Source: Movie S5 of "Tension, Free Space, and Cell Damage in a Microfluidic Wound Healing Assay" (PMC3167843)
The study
The authors culture sheets of mouse mammary epithelial cells (CLS-1) and clear part of the sheet either by scratching or, in a microfluidic channel, by a stream of trypsin that detaches cells without abrasion. They compare the two to separate the influence of free space from that of cell damage on the movement of the sheet.

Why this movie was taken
It is the classical scratch assay, used for comparison with the trypsin-cleared sheets. Cells grown in a 20 mm dish were scratched with a 1 mL pipette tip; no drug or antibody is mentioned for this movie. Cells are stained with CMFDA, a fluorescent dye used here to find and track individual cells (shown in grey). Single panel, 25x oil immersion lens. The printed clock runs from 0 to 18 h; over 109 frames this is about 10 min per frame if evenly spaced. Scale bar 100 µm. The cell density of this sample is not stated.

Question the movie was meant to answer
How do cells at the edge of a scratched sheet, and cells further back, behave over time, in speed, direction and straightness of path?

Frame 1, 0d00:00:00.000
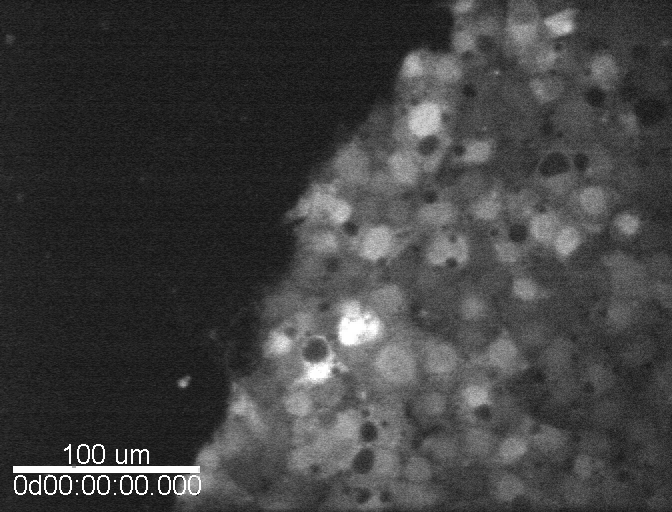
These mouse mammary epithelial cells form a sheet whose members normally hold each other through cadherin junctions linked to actomyosin, while integrins grip the substrate, so pulling by one cell is felt by its neighbours. In other epithelia, a scratch gives the sheet two cues at once: free space, where border cells can extend lamellipodia without being blocked by neighbours, and damage, where torn cells release ATP and other contents that stimulate survivors. The movie tests how far and how straight border cells move compared with cells behind them; the trypsin-cleared sheets are needed to separate the two cues.

CMFDA is trapped by esterases and thiols inside living cells, so its uneven brightness reflects dye uptake and cell thickness, and it makes individuals trackable. At time zero the sheet is still packed right up to a slanting, irregular margin, with no broad lamellipodia or leader cells resolved; the one small pointed projection could be torn cytoplasm or an early protrusion. A faint, dye-poor outline at the border may be a cell that leaked its dye, and a stained fragment lies in the cleared area, both consistent with mechanical injury. Round dye-free spaces, one ringed by bright cytoplasm, are probably vacuoles, although small gaps or unstained cells could look similar.

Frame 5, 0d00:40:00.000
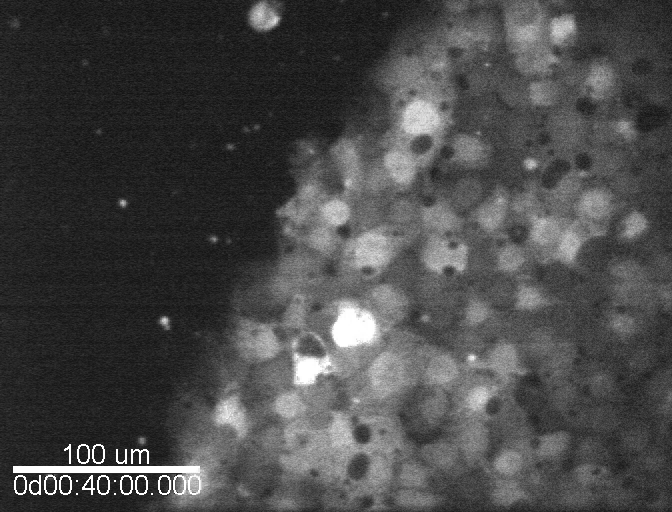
The border cells have begun moving into the cleared area, mainly by spreading at this stage. Below the pointed projection, thin, faintly stained cytoplasm has pushed the margin roughly 15-30 µm outward, while a stained body just behind it shifted only about 10 µm and cells deep in the sheet stayed nearly in place. This gradient fits lamellipodia, probably driven by Rac and Arp2/3 actin assembly, extending before neighbours are pulled along. A softer focus may blur the exact front.

The start is uneven. Spreading cytoplasm was visible within 10-20 min and now covers the dye-poor outline, whereas the pointed projection hardly advanced, which makes torn or damaged cytoplasm somewhat likelier there than a leader protrusion. The brightest cell changed from lobed to compact by 20 min and held that shape, perhaps rounding through cortical contraction or injury. A round stained cell, probably detached, appeared in the cleared area by 10 min.

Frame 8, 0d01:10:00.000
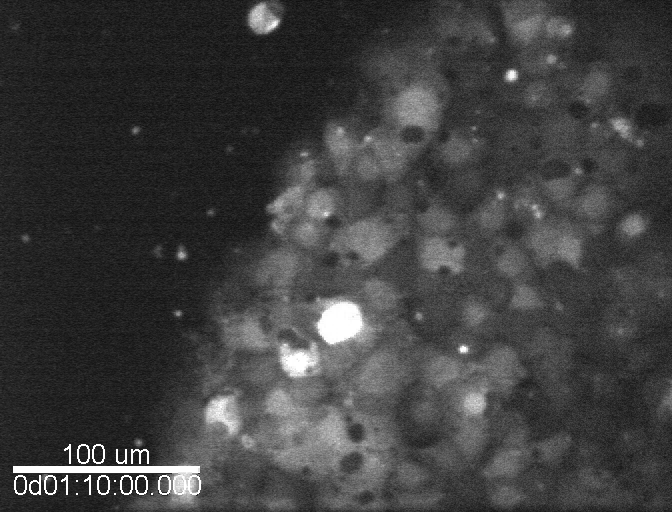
The advance has changed from mostly spreading to translocation of cell bodies, with border cells and the first few rows behind moving together into the free space. Over these 30 minutes, stained bodies near the margin and the brightest cell several rows back each shifted about 6-9 µm, roughly perpendicular to the edge (about 12-18 µm/h). The notched cell farther inside moved only 1-2 µm, and the deepest cells barely moved. Neighbours kept their order, which fits front-row traction passed backward through cadherin junctions and actomyosin, though rear cells could also crawl actively beneath one another using cryptic lamellipodia, which this dye would not reveal.

The pointed projection now advances, but only at the pace of the bodies behind it, so it is probably being carried rather than leading. The brightest cell also travels with its neighbours, suggesting it remains attached to them. The large vacuole-like space flattened and its rim faded, perhaps from cell deformation, although drifting focus could contribute.

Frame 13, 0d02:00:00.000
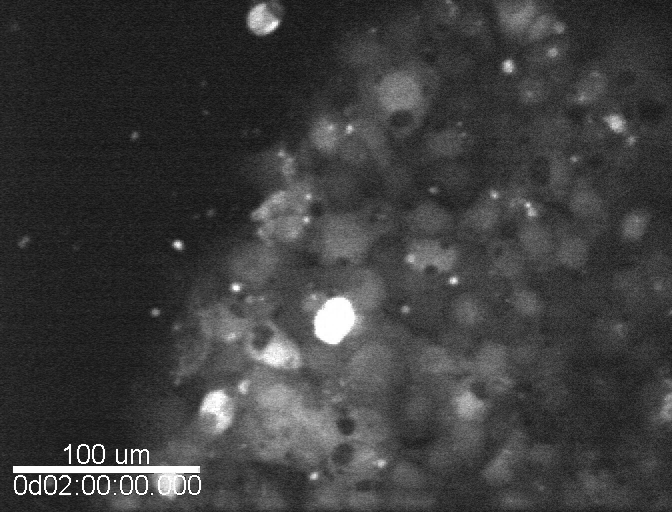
The pull toward free space now reaches deeper into the sheet. Over 50 minutes, cells at or just behind the border advanced about 10-13 µm (12-16 µm/h, little changed), and the notched cell, nearly still before, moved about 7 µm. The deepest cells shifted 0-3 µm while the detached round cell stayed put, so this gradient is not stage drift. Delayed recruitment fits tension passing backward through cell junctions, although neighbours making room, or a spreading damage signal, could also produce it.

Movement is not uniform. The brightest cell moved only about 4 µm while neighbours moved 11-13 µm, weakening my earlier suggestion that it travels firmly attached; it probably has weaker junctions or sits partly above the layer. The vacuolated cell nearer the edge drew away from it and elongated. Its dark space became round again with a stained rim, supporting a vacuole in a deformable cell and making its earlier flattening look temporary.

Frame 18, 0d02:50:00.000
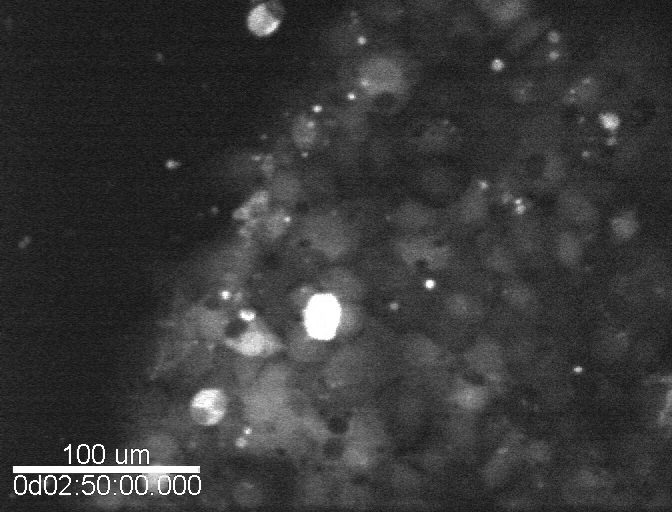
The recruitment is reaching further back while the border keeps a steady pace. Over 50 minutes, border cells and the first rows behind them advanced 10-13 µm toward free space (12-16 µm/h, unchanged), and the thin stained front moved about as far, so protrusion and body movement now appear matched. The notched cell covered about 6 µm and several cells farther back, nearly still before, moved 4-6 µm, while the deepest stayed within about 3 µm. A gradient extending inward without faster leaders fits progressive transmission through cell contacts, though it does not separate pulling from active rear-cell crawling.

The brightest cell covered about 7 µm, still less than its edgeward neighbours, so it remains a partial follower. The stained cell near the lower margin also lagged, moving about 5 µm as it rounded, probably because it is loosely attached. The vacuolated cell tapered to a rear point, as if stretched; a bright body that appeared beside its vacuole travelled with it, perhaps captured debris or its own compartment.

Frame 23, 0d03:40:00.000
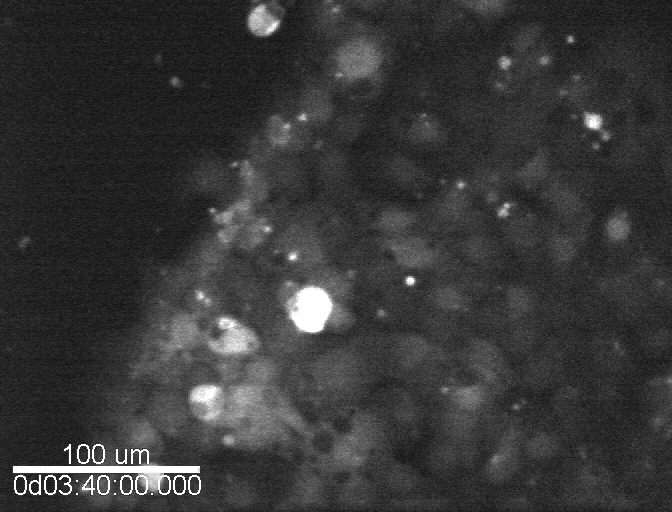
The sheet keeps advancing at its earlier pace, but recruitment of the rear is becoming uneven. Over 50 minutes most border and near-border cells moved about 10-15 µm outward (12-18 µm/h), as did the thin stained front, while the notched cell again covered about 6 µm. Deep cells behind the upper border moved roughly 4-8 µm, yet some deep in the lower part barely moved, and the detached round cell stayed put. Pulling through cadherin contacts probably varies locally with junction strength or crowding, though local differences in active crawling would look similar.

The vacuolated cell moved about 11 µm while its rear point withdrew and blunted, consistent with rear adhesions releasing and myosin contracting the tail. Its bright body became ring-like as the dark space shrank, possibly a compartment remodelling, although focus could contribute. The rounded cell near the lower margin shifted only about 2 µm, and its neighbour closed up behind it, further evidence of weak traction.

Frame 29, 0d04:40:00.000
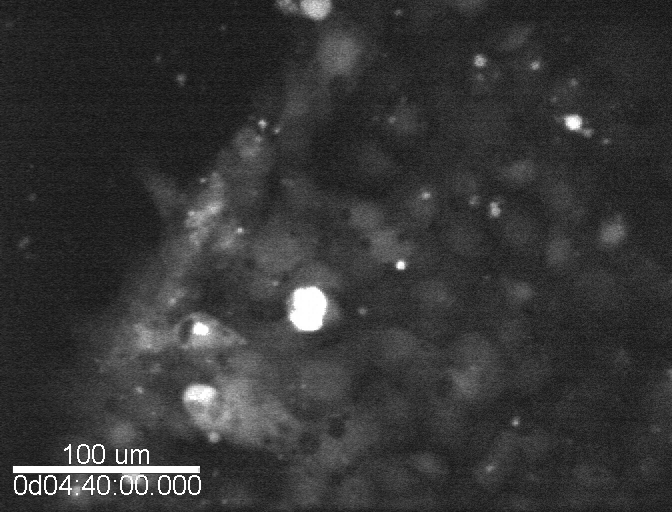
Recruitment has strengthened: cells just behind the border region now nearly match the leaders. Over this hour border cells moved about 14-18 µm, close to their earlier rate, while several stained cells farther inside than the brightest cell covered about 14-15 µm. Deeper cells moved unevenly, from 4 to 13 µm. This fits wider mechanical coupling, though active crawling by inner cells remains possible.

A dye-poor border cell has pushed a pointed protrusion about 20-25 µm into free space, slightly ahead of the bodies behind it, and may be starting to act as a leader. The brightest cell moved only about 1 µm as neighbours passed, so it is now essentially uncoupled. The vacuolated cell advanced about 16 µm and drew out a tail again, suggesting repeated stretch and release; its dark space reopened beside a now compact bright body.

The round cell near the upper border shifted nearly 30 µm toward the sheet between about 4:00 and 4:30, then stopped, probably rolling or being tugged on weak adhesions.

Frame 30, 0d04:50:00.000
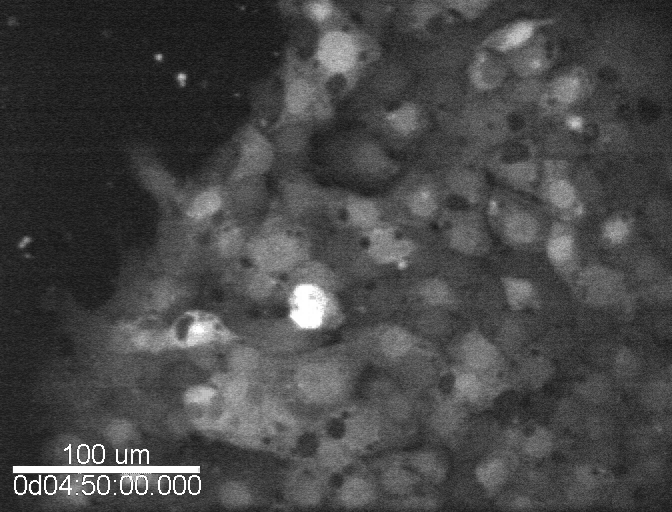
The sheet probably continued the same slow advance. The abrupt brightening is a refocus from above the layer into it, not new dye uptake. Most cell bodies shifted only a few micrometres in these 10 minutes, and the brightest cell about 1-2 µm.

The sharper plane shows that the inner cells still form a largely continuous sheet, as transmission of tension through junctions would require, though it does not prove that transmission. Several small bright bodies dimmed on refocusing, so they probably lie on top of the layer as debris or shed cell fragments.

The border cell's pointed protrusion remains ahead of its neighbours, supporting a leader role, while faint cytoplasm beyond the vacuolated cell forms a second forward region, leaving a concave edge between them. Round dark spaces occur in or beside many cells, so vacuoles appear common rather than confined to wound-edge damage. The vacuolated cell's bright body now merges with stained cytoplasm; its earlier changes may largely have reflected focus rather than compartment remodelling.

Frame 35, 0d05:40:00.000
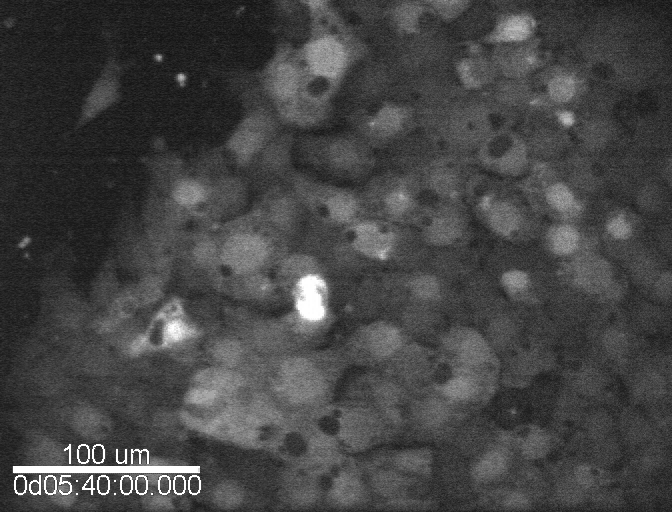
The pointed border cell has broken away from the sheet, turning from possible leader into a lone migrant. It stretched ahead by about 25 µm over 30 minutes while still joined by a thinning rear, then separated between 5:20 and 5:30, jumping about 20 µm. That burst probably reflects elastic recoil as its last adhesions or cell contacts gave way, helped by myosin contraction. It then slowed and its long axis swung round, suggesting that it is choosing a new polarity without neighbours to orient it.

The sheet did not falter. Edgeward cells still advanced about 11-15 µm (13-18 µm/h), intermediate cells about 8-10 µm and the deepest about 2-3 µm, while faint cytoplasm spread into the concave edge. My earlier leader reading now looks weak, since the sheet advances without this cell.

The vacuolated cell moved about 15 µm and withdrew its tail again. The brightest cell elongated but made no net advance, remaining uncoupled.

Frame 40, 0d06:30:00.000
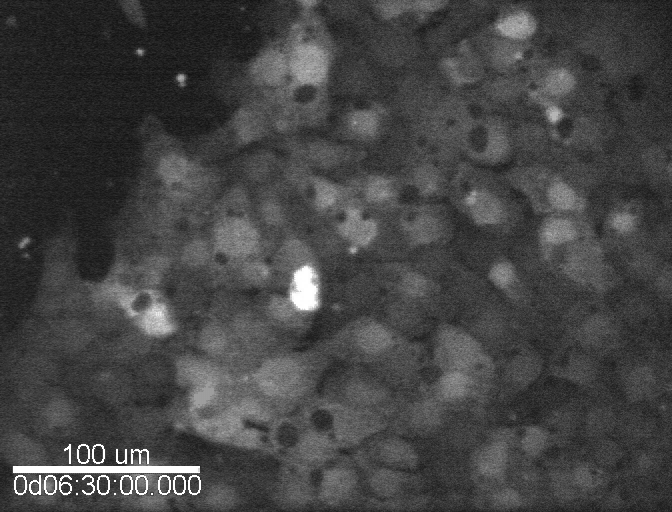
The sheet keeps its pace, but its margin is turning from a broad slope into advancing tips separated by concave gaps. Over 50 minutes the upper tip's stained cell moved about 15 µm (18 µm/h), intermediate cells about 8-12 µm and the deepest about 3-6 µm. Faint cytoplasm below pushed out a second tip, roughly 20-25 µm, while the edge between them stayed back as a narrow, smooth-based notch. Tips are probably driven by lamellipodia; in other epithelia, concave edges often carry tensed actomyosin cables, which this dye cannot show.

The vacuolated cell stretched toward the notch by 6:00-6:10, then shortened as its vacuole moved forward and its bright body followed, continuing its extend-and-contract cycle.

The lone migrant almost left the field, covering roughly 45 µm along the wound, much of it around 5:50-6:00. Losing neighbours probably frees its speed and also its direction. The brightest cell moved about 6 µm with its neighbours, so "uncoupled" was too strong: it follows weakly.

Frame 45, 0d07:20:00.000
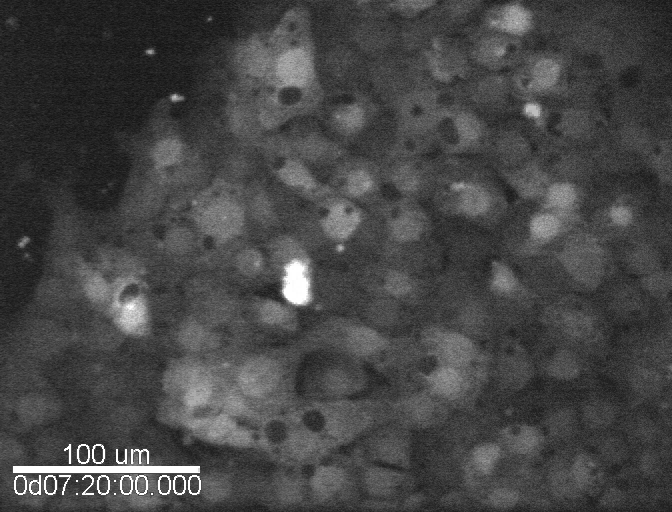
The sheet is now filling its narrow notch mainly by spreading cytoplasm. The lower tip first sent a thin projection toward the upper one by 6:50, leaving a small round opening behind it; faint cytoplasm then filled the space, most visibly by 7:00, moving the notch base roughly 35-40 µm, while the vacuolated cell behind advanced only about 13 µm. This probably combines lamellipodia from the flanking cells with contraction along the concave edge. It argues against a fixed edge lagging behind its tips.

The upper tip's cell slowed to about 8-11 µm in 50 minutes (10-13 µm/h), but the vacuolated cell kept about 16 µm/h, so the border as a whole did not slow. Cells that began 35-95 µm behind the edge now move as fast as border tissue (about 10-11 µm/h), and several upper inner cells covered 10-18 µm. Recruitment is therefore near complete over that depth, perhaps helped by active crawling, while many lower and deep cells moved only 0-5 µm. The notched cell moved about 10 µm and rounded; the brightest cell again followed weakly, about 5 µm.

Farther inside, a dark crescent widened around a faintly stained cell, possibly a gap from local separation, though a vacuole or overlapping cells could look similar.

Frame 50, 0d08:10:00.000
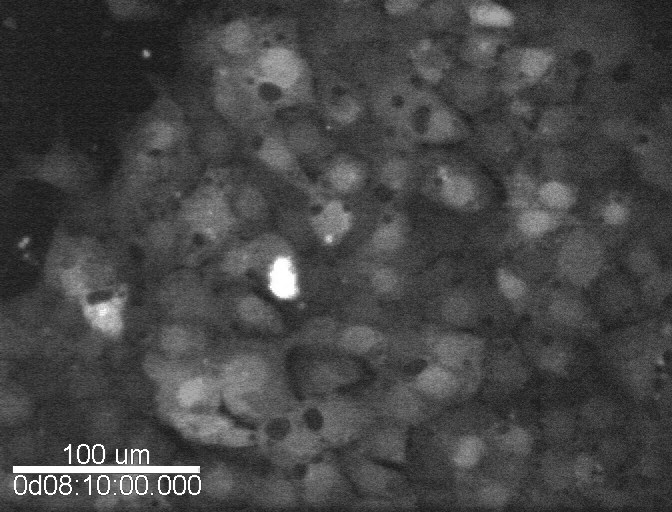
The sheet is still closing in on itself as it advances. Faint, thin cytoplasm from the lower tip filled more of the notch and spread upward and across, now partly enclosing a pocket of free space. This fits lamellipodia exploiting open substrate from the side, although the pocket may remain open beyond the field.

Cell bodies followed unevenly. The vacuolated cell kept its pace, about 13 µm in 50 minutes (16 µm/h), as its vacuole flattened, while the upper tip's cell covered about 9 µm. Several intermediate cells moved 5-8 µm, but one behind the upper border moved about 16 µm. The deepest cells shifted about 4 µm, and one inner cell slipped about 5 µm backward, so tension probably does not pull all followers equally.

Between two bright lower cells, a dark slit opened around 7:50, probably a contact giving way under uneven pulling, though overlap or a vacuole remains possible. The earlier dark crescent flattened instead of widening, weakening my suggestion of progressive separation there.

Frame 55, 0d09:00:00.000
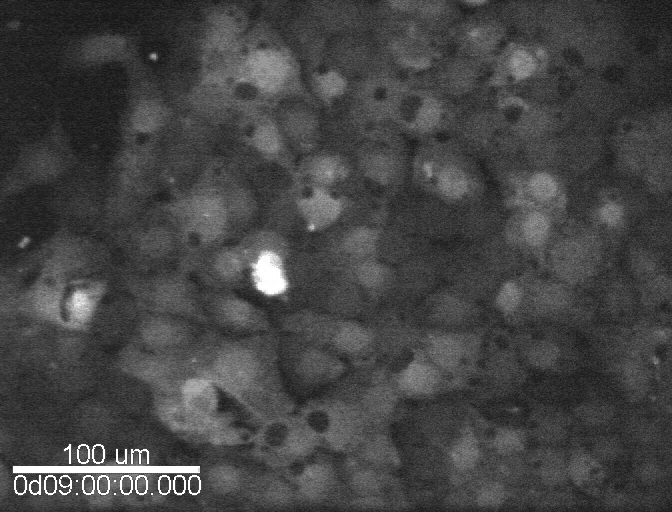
The sheet has covered most of the pocket of free space it had been enclosing. Faint cytoplasm spread across it from its flanks, most clearly after 8:40, while the stained debris there stayed in place; this suggests thin lamellipodia sealing the gap by advancing along open substrate. The vacuolated cell moved in behind, covering about 14 µm (17 µm/h) as its dark space rounded, then bent into a crescent around the bright body.

The upper tip's cell advanced about 12 µm, and a faint cell entering from above stretched into the free space, swung its long axis and now seems to meet the tip. It may be the lone migrant returning, but another border cell is equally possible.

Followers remain uneven: the brightest cell moved about 8 µm, deeper cells about 2-9 µm. The lower dark slit widened to a wedge while the bright cell beside it rounded and shifted about 5 µm backward, strengthening the case for a contact pulled apart, probably with local retraction.

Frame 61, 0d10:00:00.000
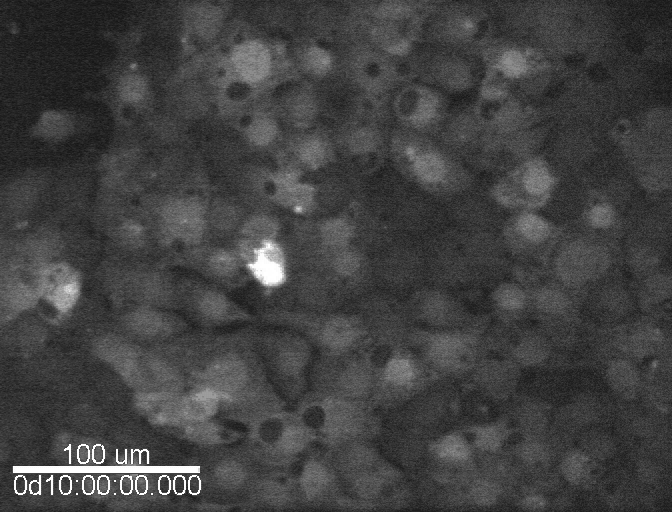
The faint cell that met the upper tip has left it again, so that contact was brief. From about 9:20 it swung round and drew out a pointed tail, which it withdrew by 10:00, finishing compact nearly 50 µm along the open space. That is about three times the sheet's pace, and the tail suggests adhesions releasing late under myosin contraction. It shows how free movement becomes once neighbours no longer hold a cell.

The sheet meanwhile drew more intermediate cells forward: several moved 11-16 µm, close to the vacuolated cell's 9-13 µm, while the deepest moved about 0-6 µm. The upper tip's cell covered about 17 µm, largely along the wound, so border paths are not all straight outward.

Below, the dark wedge narrowed to a slit as the bright rounded cell beside it flattened, so that separation was probably reversible. Farther forward, dark seams sharpened around stretched cells, perhaps marking strained contacts, although overlap could look similar.

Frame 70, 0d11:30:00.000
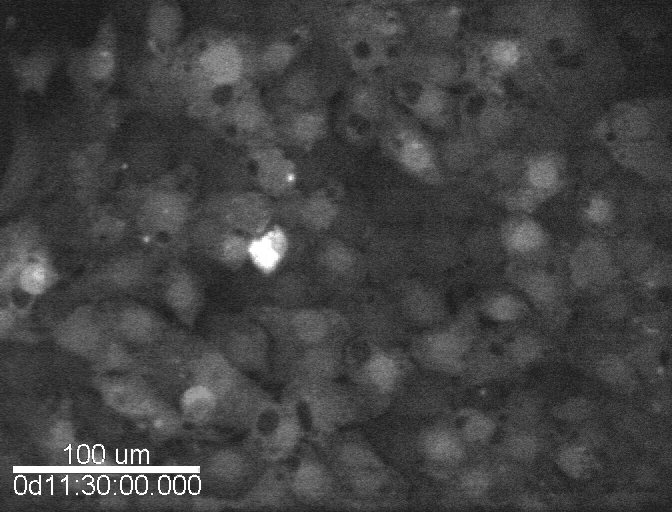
The sheet is still crossing the wound, but more slowly. Over 90 minutes the vacuolated cell and a large stained cell near the upper border each moved about 16 µm (11 µm/h, down from 12-18), intermediate cells about 8-17 µm and the deepest about 3-7 µm. Less open substrate ahead or fading injury signals could explain this. The upper tip's cell covered about 21 µm, still veering along the wound as it drew out a point.

The lone faint cell turned back to the sheet and seemed to touch it by 10:30-10:40, then pulled away with a trailing tail and moved roughly 40 µm in 50 minutes. Contact probably repolarized it without building lasting cadherin adhesion.

The brightest cell shifted about 7 µm, mostly sideways. In the lower sheet, the dark slit reopened around 10:30 and had narrowed again by 11:20, supporting reversible separation. The bright cell beside it hardly moved but rounded into a sharply outlined body, perhaps entering mitosis or retracting from damage; no division is visible.

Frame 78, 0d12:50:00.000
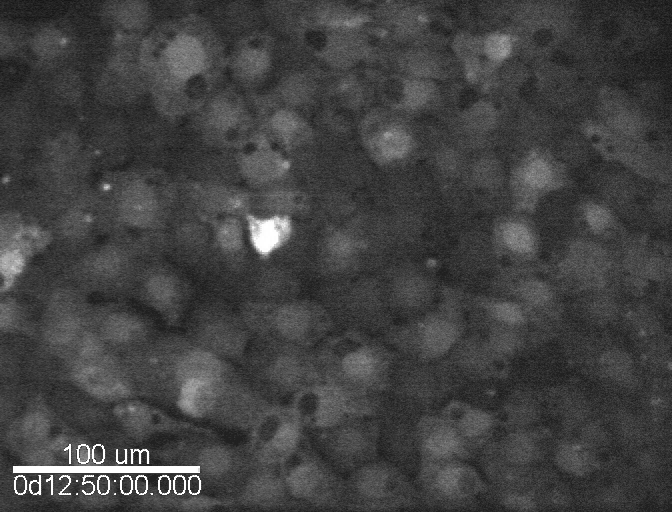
The lone cell has rejoined the sheet, and the last open space in view is closing. It touched the upper tip's cell at about 11:40, spread against it into a continuous band by 12:00 and was still joined when it left the field around 12:40. This contact lasted about an hour, unlike its earlier touches, so it could probably build adhesion once both cells spread together. The band roofed over a pocket of free space, which shrank steadily as cells spread in from its sides.

The sheet's slowdown has not deepened: the large stained cell near the upper border moved about 19 µm in 80 minutes (14 µm/h), cells just behind the border about 10-15 µm, and the deepest about 2-5 µm, so traction is probably still concentrated toward the free side. The upper tip's cell moved roughly 25 µm, now mainly outward, and lost its point.

Below the bright rounded cell the slit reopened from about 12:00 and became a dark crack about 50 µm long by 12:50. Neighbouring files of cells are probably shearing apart where cadherin contacts are weak. The bright cell softened without producing daughters, making mitosis less likely. The brightest cell moved about 8 µm, mostly sideways.

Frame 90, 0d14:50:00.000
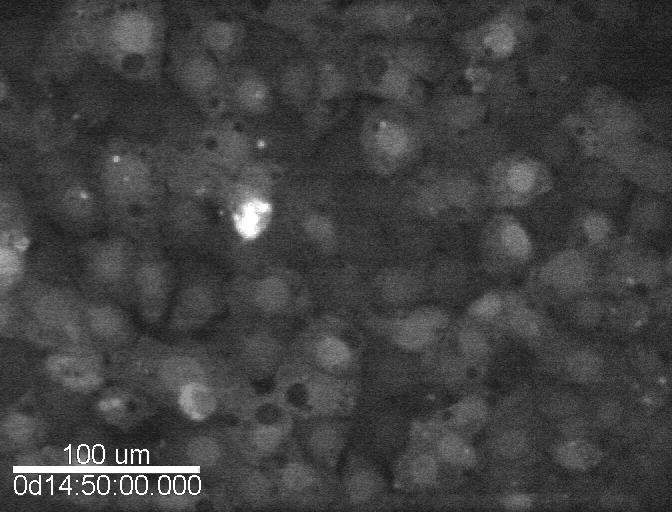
The sheet has sealed the last enclosed pocket of free space in view, which disappeared by 13:20, and its cells are still moving outward. Over two hours the large stained cell near the upper border moved about 30 µm (15-16 µm/h), and several cells behind it about 22-26 µm, though the layer as a whole averages only 4-5 µm/h. Farther inside, one cell advanced about 16 µm, while another that had recently moved forward made almost no net progress and spread. Local junction strength, crowding and each cell's own polarity probably determine who follows.

The brightest cell moved about 11-14 µm. The smaller stained cell beside it came into contact by 13:10, overlapped it by 13:30 and was no longer distinguishable by 14:10. It most likely slipped beneath, supporting the idea that the brightest cell sits partly above the layer, although engulfment or dye loss is possible.

The long lower crack had largely closed by 13:30, so that shearing was reversible, like the earlier slits. The bright rounded cell beside it stayed nearly still and did not divide.

